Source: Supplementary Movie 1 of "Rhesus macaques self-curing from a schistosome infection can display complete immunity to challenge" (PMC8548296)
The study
The authors infect rhesus macaques with the blood fluke Schistosoma mansoni, collect blood over 62 weeks (second exposure to the parasite at week 42), follow the infection and antibody levels, and test what the plasma does to young larvae (schistosomula) in culture.

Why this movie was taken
It is part of the plasma co-culture tests. Cercariae were mechanically transformed into schistosomula and kept in medium for 72 h. Macaque plasma collected 16 weeks after the first infection was then added (33% v/v in the viability assay), and the larvae were filmed after 48 h of co-culture. Companion movies show larvae with plasma from 20 weeks after the second exposure, and larvae without plasma. Single panel, transmitted light, Olympus CKX41 inverted microscope; no fluorescent marker is described for this recording. The elongated bodies are schistosomula. The printed scale bar reads 200 pixel; its length in µm, the frame interval and whether the plasma was from one animal or pooled are not stated.

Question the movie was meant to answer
What is the motility of schistosomula after 48 h with this plasma, and how does it compare with larvae kept without plasma?

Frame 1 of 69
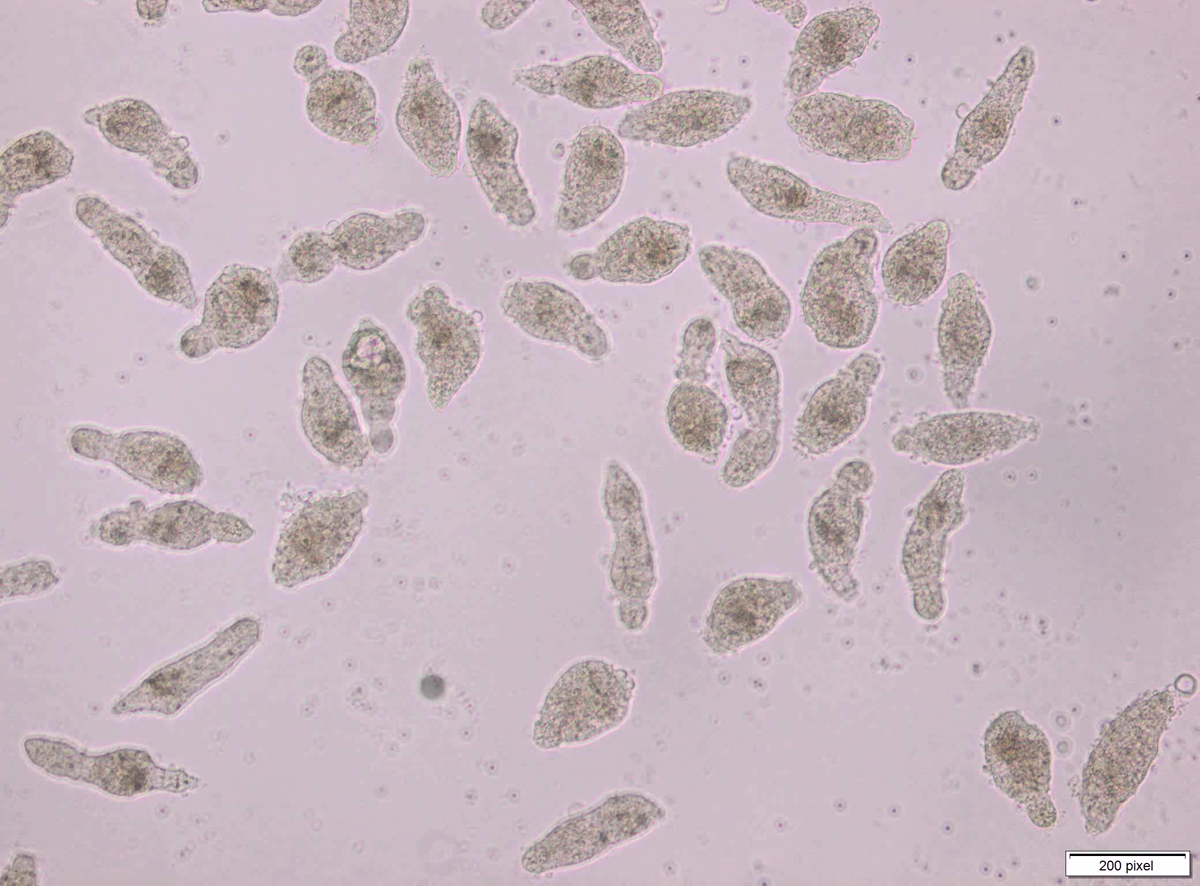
These are schistosomula, larvae that have shed the cercarial tail and are becoming intramammalian parasites. A living syncytium, the tegument, covers each one and is its interface with host plasma. Beneath it, circular muscle narrows and lengthens the body while longitudinal muscle shortens it; the two work against each other around a deformable interior, and in a host this drives migration through tissue and vessels.

The plasma, drawn 16 weeks after first infection, could supply antibodies that bind the tegument, plus complement if still active, as well as nutrients and other factors. The test is whether larvae still move after 48 h in it; the comparison needs the no-plasma movie.

Most larvae here keep an intact body form, and their shapes differ widely: some are slender, others are plump with a narrow, knob-like end set off by a constriction. This mix fits muscles caught at different phases of contraction, but fixed contracture could look the same, so one frame cannot establish motility. Many bodies are coarsely granular with rough, beaded margins, which may reflect tegument damage, shed membrane or plasma material stuck to the surface. One larva holds clear, vacuole-like spaces, probably a sign of injury, although a distended gut is possible. Granularity alone does not show death; movement in later frames will be the better evidence.

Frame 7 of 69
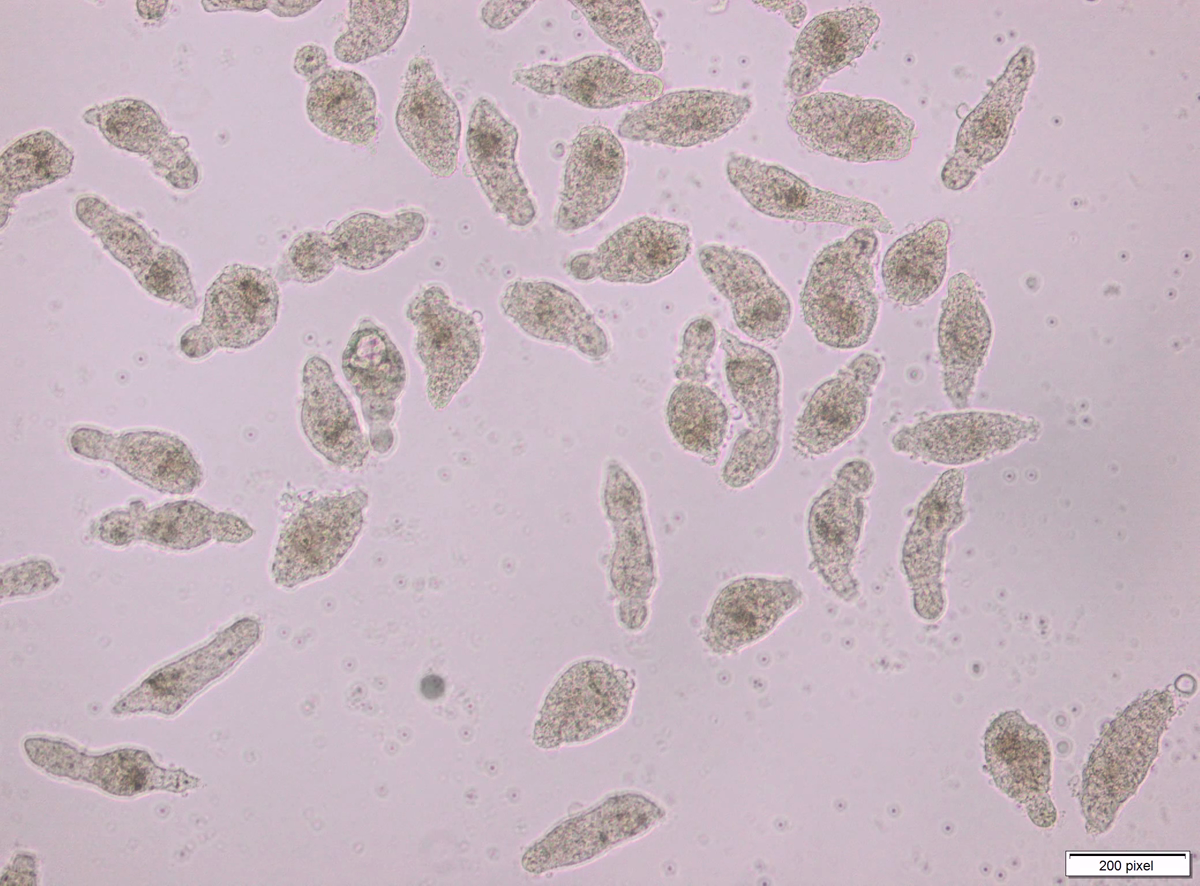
Nearly all the schistosomula are still over this interval: no larva lying fully in view lengthens, shortens, bends or shifts its narrow end, and the constrictions, the swollen bodies and the clear spaces in the vacuolated larva all keep their form. If their muscles were cycling out of step, many bodies in a group this large should change shape, provided the interval spans a contraction. The varied shapes therefore look more like postures held by inactive muscle than passing phases of contraction.

One larva cut off by the edge of the field may be an exception. Its plump part and its blunt narrow end shift by a trace while its neighbours stay fixed, which could be weak muscle activity but is too small to be sure of here.

Because the frame interval is unknown, the stillness may be only a brief pause, and it does not separate death from paralysis or quiescence. If it lasts, one possible cause is antibody, perhaps with complement, damaging the tegument so that the ion balance needed for muscle contraction fails; the rough margins are compatible with that but do not show it. The plasma's role still depends on the no-plasma larvae.

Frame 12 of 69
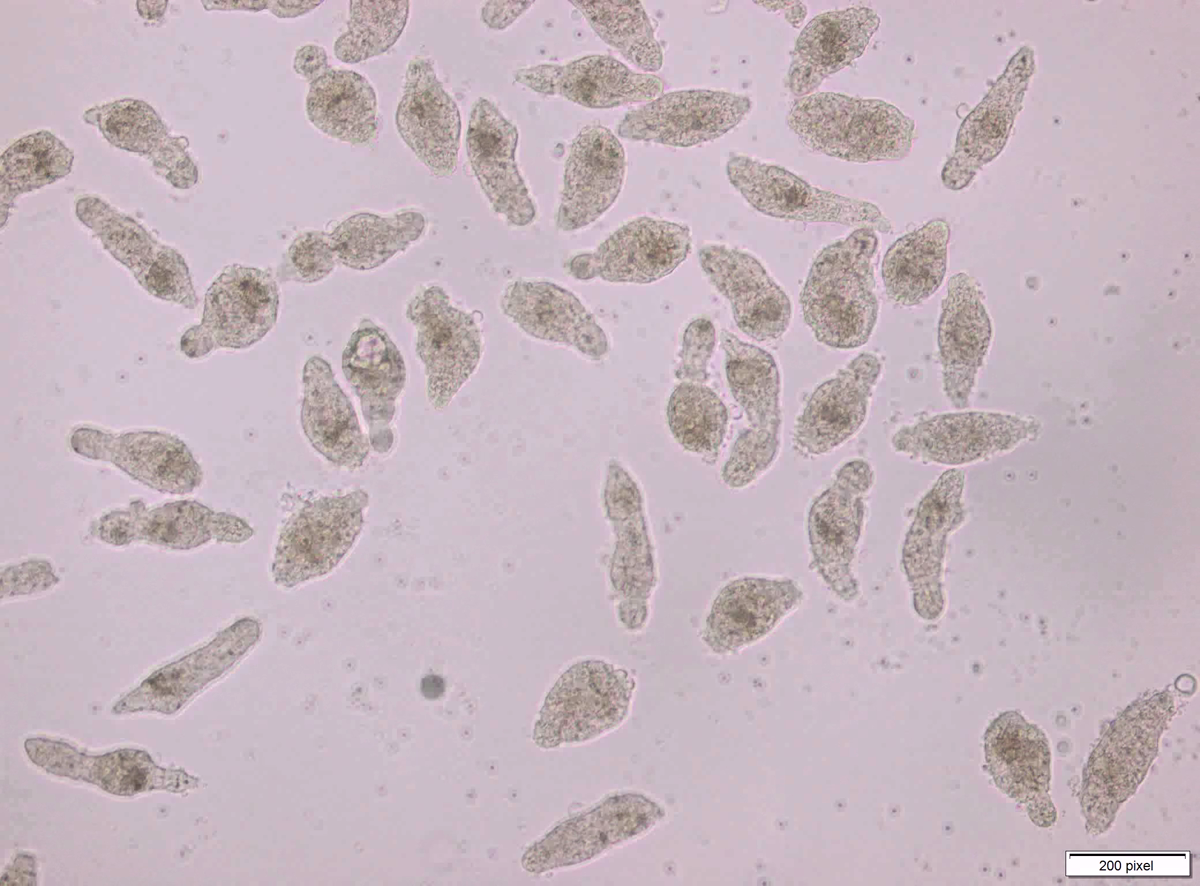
One schistosomulum, cut off by the edge of the field, shows slight movement: its narrow part draws back a little toward the field edge while the plump part behind its waist bulges. Its neighbours do not move, so this is probably weak body-wall contraction pushing the soft interior from one part to another rather than drift.

All the other larvae remain motionless: no body shortens, stretches or bends, and the narrow ends neither extend nor retract. A twitch that relaxed again would not explain this unless it fell entirely between frames, so the evidence for inactivity across most of the group is stronger, though the unknown frame interval still limits it.

The still larvae also show no visible progress of damage. Their outlines do not swell or collapse, the beaded margins do not grow or shed, and the vacuolated larva keeps the same clear spaces. If plasma factors injured the tegument, the visible part of that injury probably happened earlier in the 48 h, and this recording samples its outcome; slow continuing damage could also go unnoticed here. The stable outlines do not prove viability, because a dead larva can keep its form for some time.

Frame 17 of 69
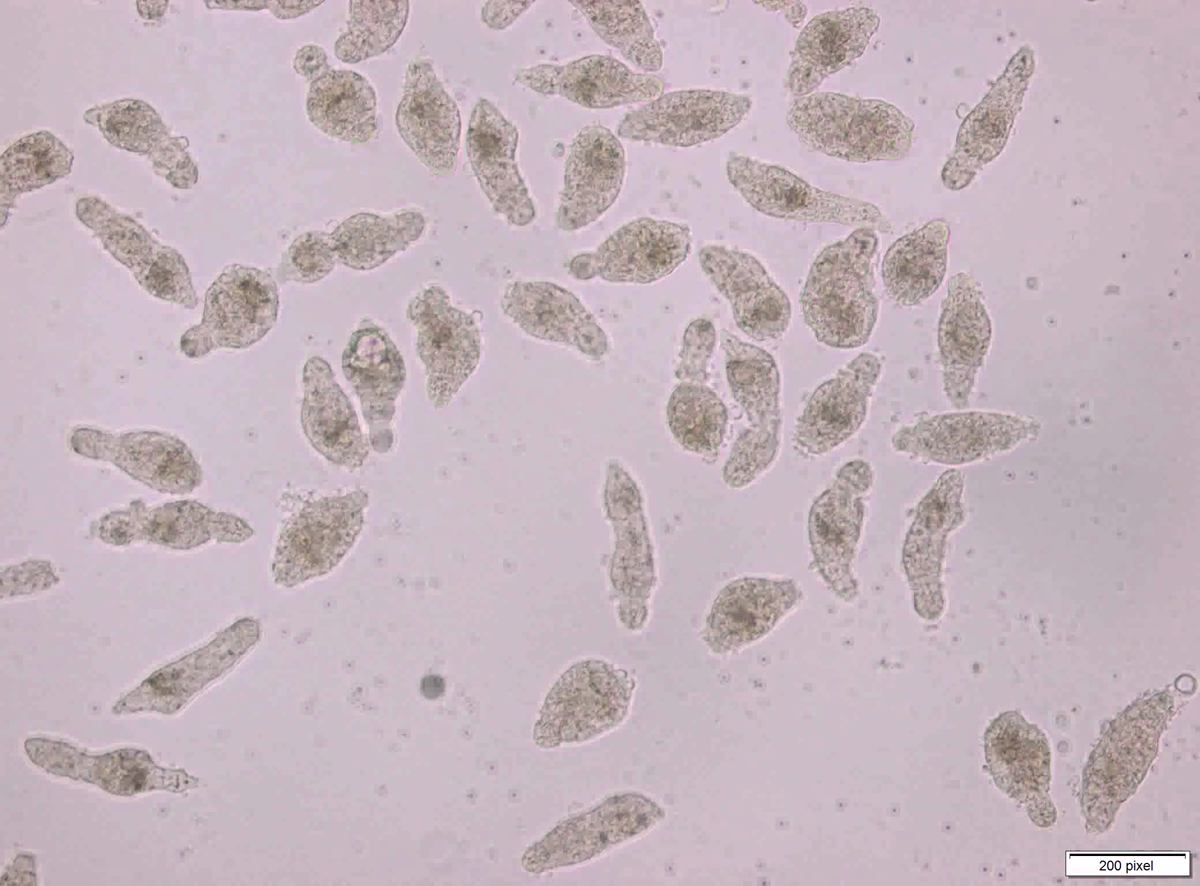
The larva at the field edge keeps changing shape: its narrow end draws back toward its body and the plump part beyond the waist bulges further, as expected if longitudinal muscle is shortening it. At least one schistosomulum therefore probably still has working body-wall muscle after 48 h in this plasma.

The rest do not move: no body shortens, bends or extends its narrow end, and neighbours lying almost in contact keep the same gaps. The interior adds something here. In a living larva, body-wall contraction pushes the soft tissue and gut contents back and forth even when the outline changes little, yet the dark granular masses inside these still bodies stay where they were. This makes weak internal contractions less likely, although ciliary beating in flame cells would be too fine to see at this magnification, and image compression could hide faint motion.

The clear spaces in the vacuolated larva look slightly different in contrast, but their boundaries stay put, so this is not evidence that they are filling or emptying. The beaded margins also persist without visible shedding. Most larvae are therefore consistent with lasting paralysis or death before filming, but these frames cannot separate the two or assign the cause to antibody.

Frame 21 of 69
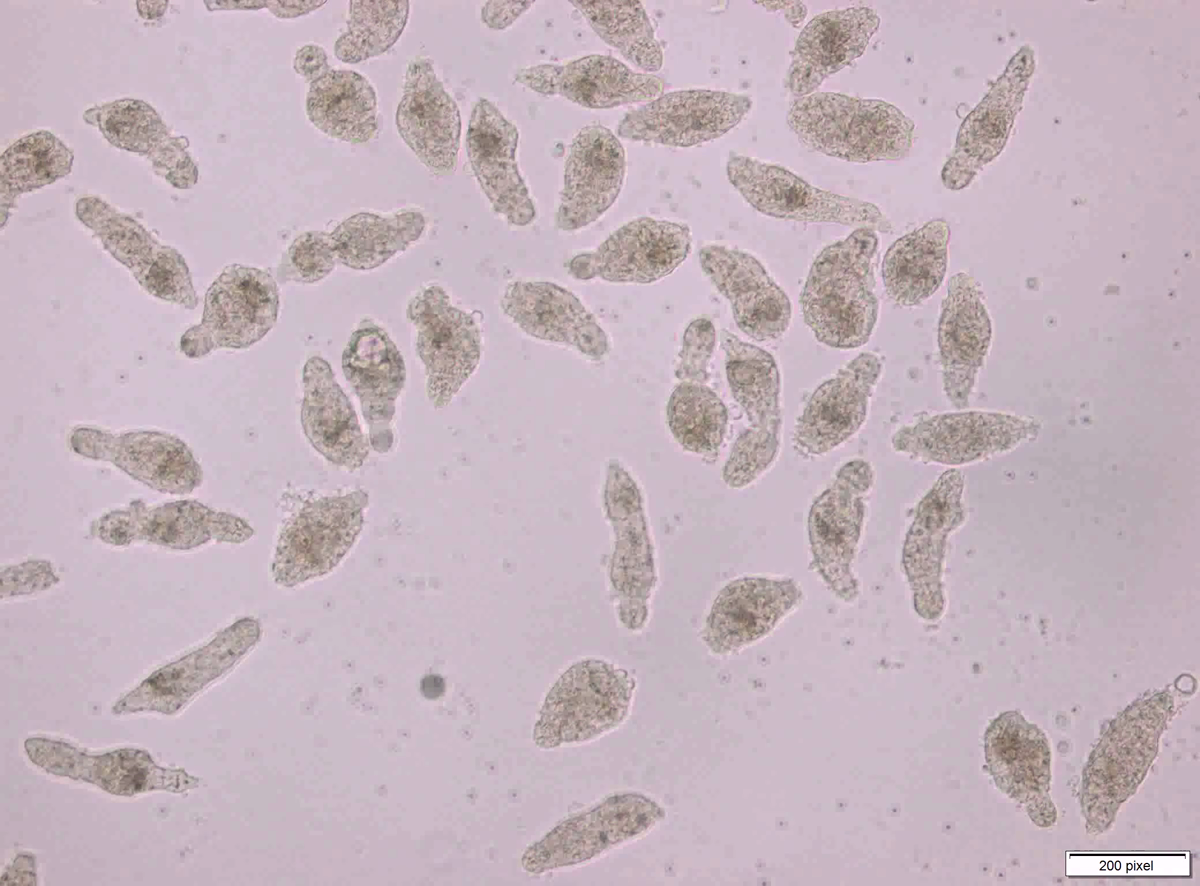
The edge larva moves slightly again, its narrow end and far flank shifting while its neighbours stay fixed. The other schistosomula remain still: none shortens, bends or extends its narrow end. The small particles lying beside them also stay in place, so no larva is visibly stirring the medium, although particles settled on the plate might not respond to weak movement.

The way most of them stopped may say something about the cause. Praziquantel, in other work, makes schistosomes contract in spastic paralysis through calcium influx (PMC6901322). These larvae instead hold a mix of slender, curved and knob-ended forms, which argues against one shared contracture of the longitudinal muscle. More probably, muscle activity failed in each larva at a different posture, as might follow gradual loss of energy or ion balance, and local swelling or tegument damage could have reshaped some bodies afterwards. That remains a guess, since the stopping itself was not filmed, and neither death nor a role for antibody is shown.

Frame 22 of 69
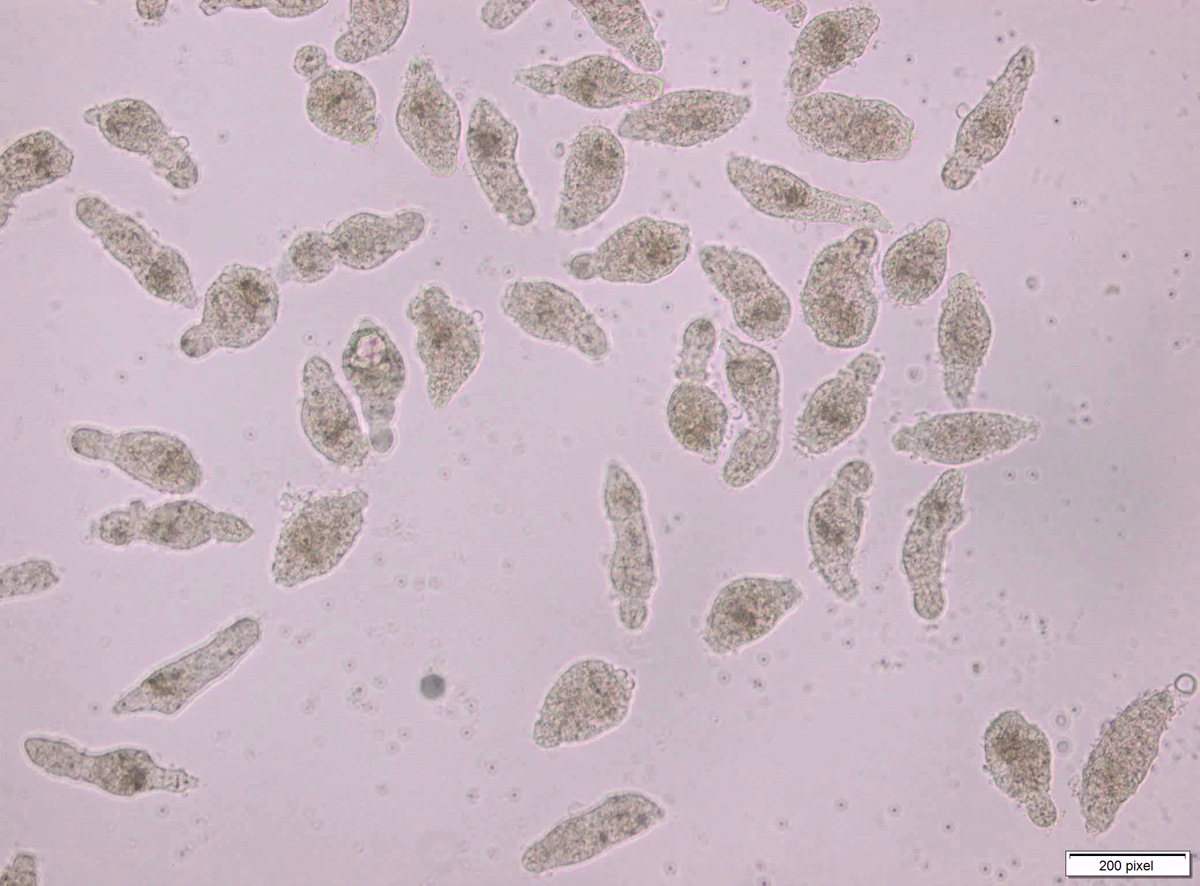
The edge larva changes posture clearly: its narrow end pushes outward and a slim neck appears behind it, while its neighbours keep their places. Such a neck is what circular muscle makes when it squeezes one stretch of the body and drives the tip forward, so this larva is probably alive and active. The change coincides with a refresh in image compression, so part of it may have built up over the preceding frames.

The other schistosomula show no movement across this step: bodies, constrictions and narrow ends keep their form, and the larvae lying almost in contact keep their gaps. Their sharper granules and margins come from the refresh, which affects the whole field, and do not mean the tegument has roughened or the contents have shifted.

The dark masses inside the still larvae, probably gut contents or dense tissue, reappear in the same places, so no lasting displacement had built up unseen between refreshes. Brief, reversible twitches remain possible. The evidence favours inactive body-wall muscle in most of the group, without distinguishing paralysis from death or showing that antibody caused it.

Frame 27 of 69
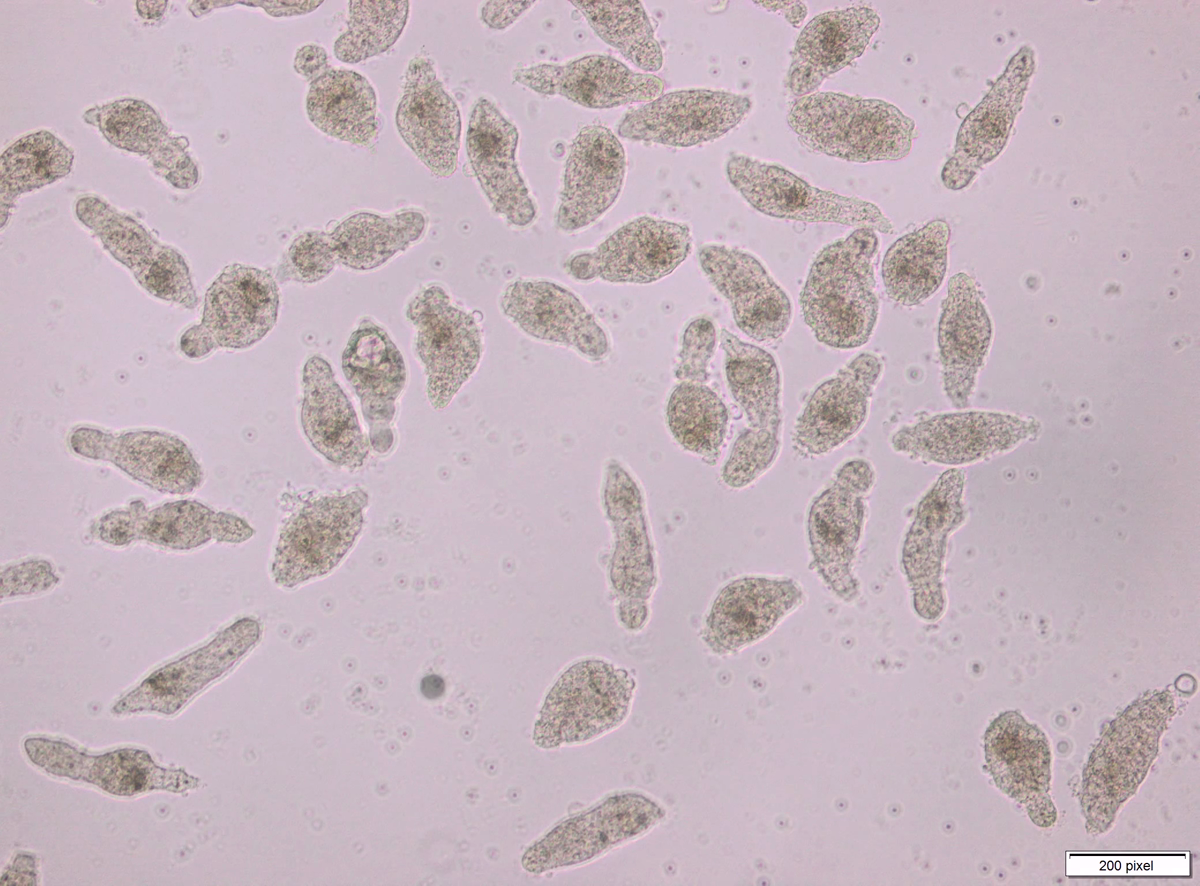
The edge larva makes its clearest movement so far: its narrow end reaches outward by roughly a tenth of a typical larva's length, and the middle of its body arches toward the field edge. Extension of the tip together with bending of the middle, while every neighbour stays fixed, is best explained by coordinated circular and longitudinal muscle rather than by drift.

The remaining schistosomula did not visibly move: no body shortens, bends or extends its narrow end, in isolated larvae or in those lying close together. Because the isolated larvae are as still as the crowded ones, crowding is unlikely to be what holds them in place. With one larva active in the same field, the muscles seem inactive in the still larvae themselves.

Small, clear, rounded bodies sit against the margin of several larvae, including one plump larva in the open area, and they neither enlarge nor detach. They could be tegumental blebs, which in other work accompany surface injury, or vesicles and debris stuck to the surface. Their stability suggests that any visible damage came before filming, or is proceeding too slowly to see here. Stillness still does not separate death from paralysis, and attributing it to the plasma needs the larvae kept without it.

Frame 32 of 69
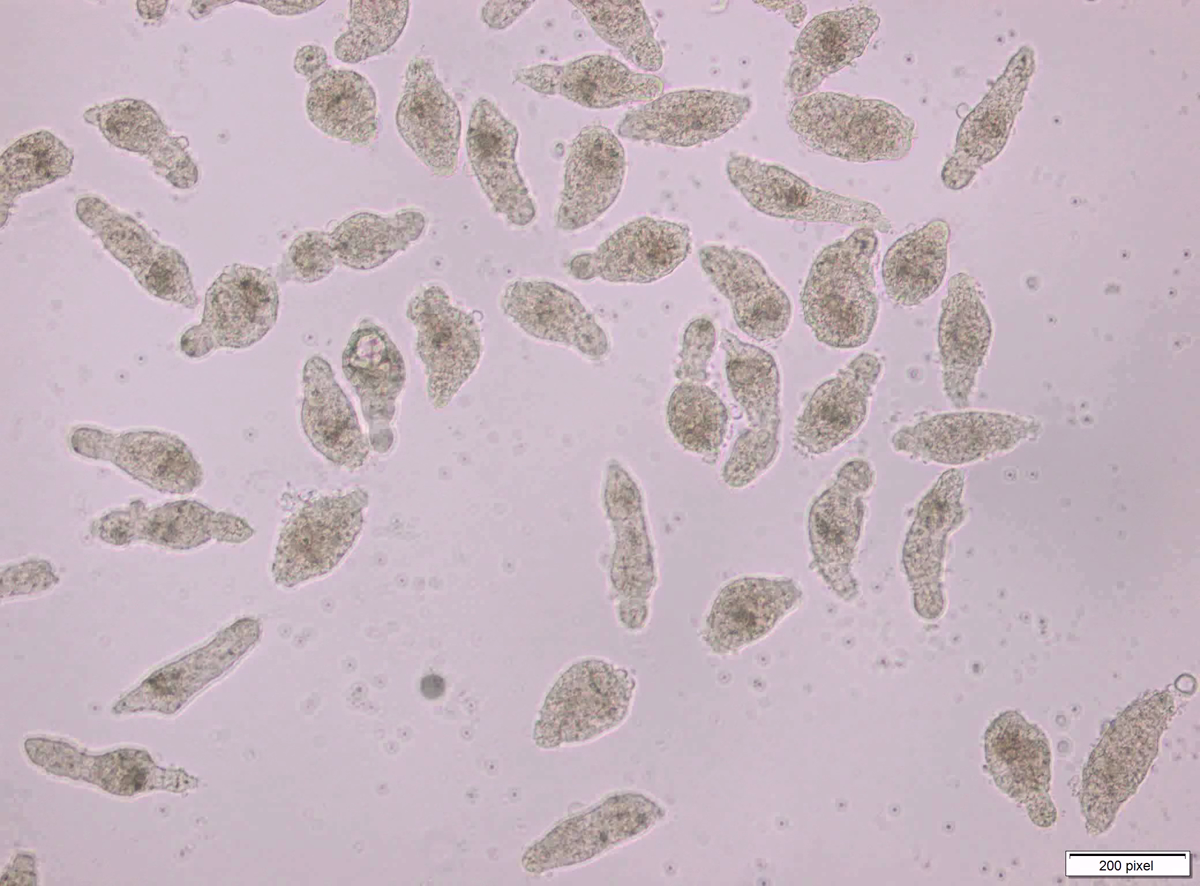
The edge larva holds its narrow end extended while the middle of its body lifts further toward the field edge and dark material inside the tip changes position, so its muscle is still working. The other schistosomula stay inactive, with no body lengthening, bending or probing with its narrow end. The faint particles that fade from the medium near the open-area larvae are lost to compression smoothing, so they do not show that a larva has stirred or cleared them.

The steady waists of the still larvae are informative in another way. A constriction that came and went would be circular muscle squeezing in a wave, but the knob-ended larvae keep the same neck without it travelling or relaxing. Fully slack muscle might let a pressurised body round out, so these necks are probably held by a locked local contraction, as could follow energy failure, or by a body wall that has stiffened or lost internal pressure. Varied postures argue against one uniform contracture, but not against contractures locked in different places. Neither possibility distinguishes dying larvae from dead ones, or identifies the plasma component responsible, if any.

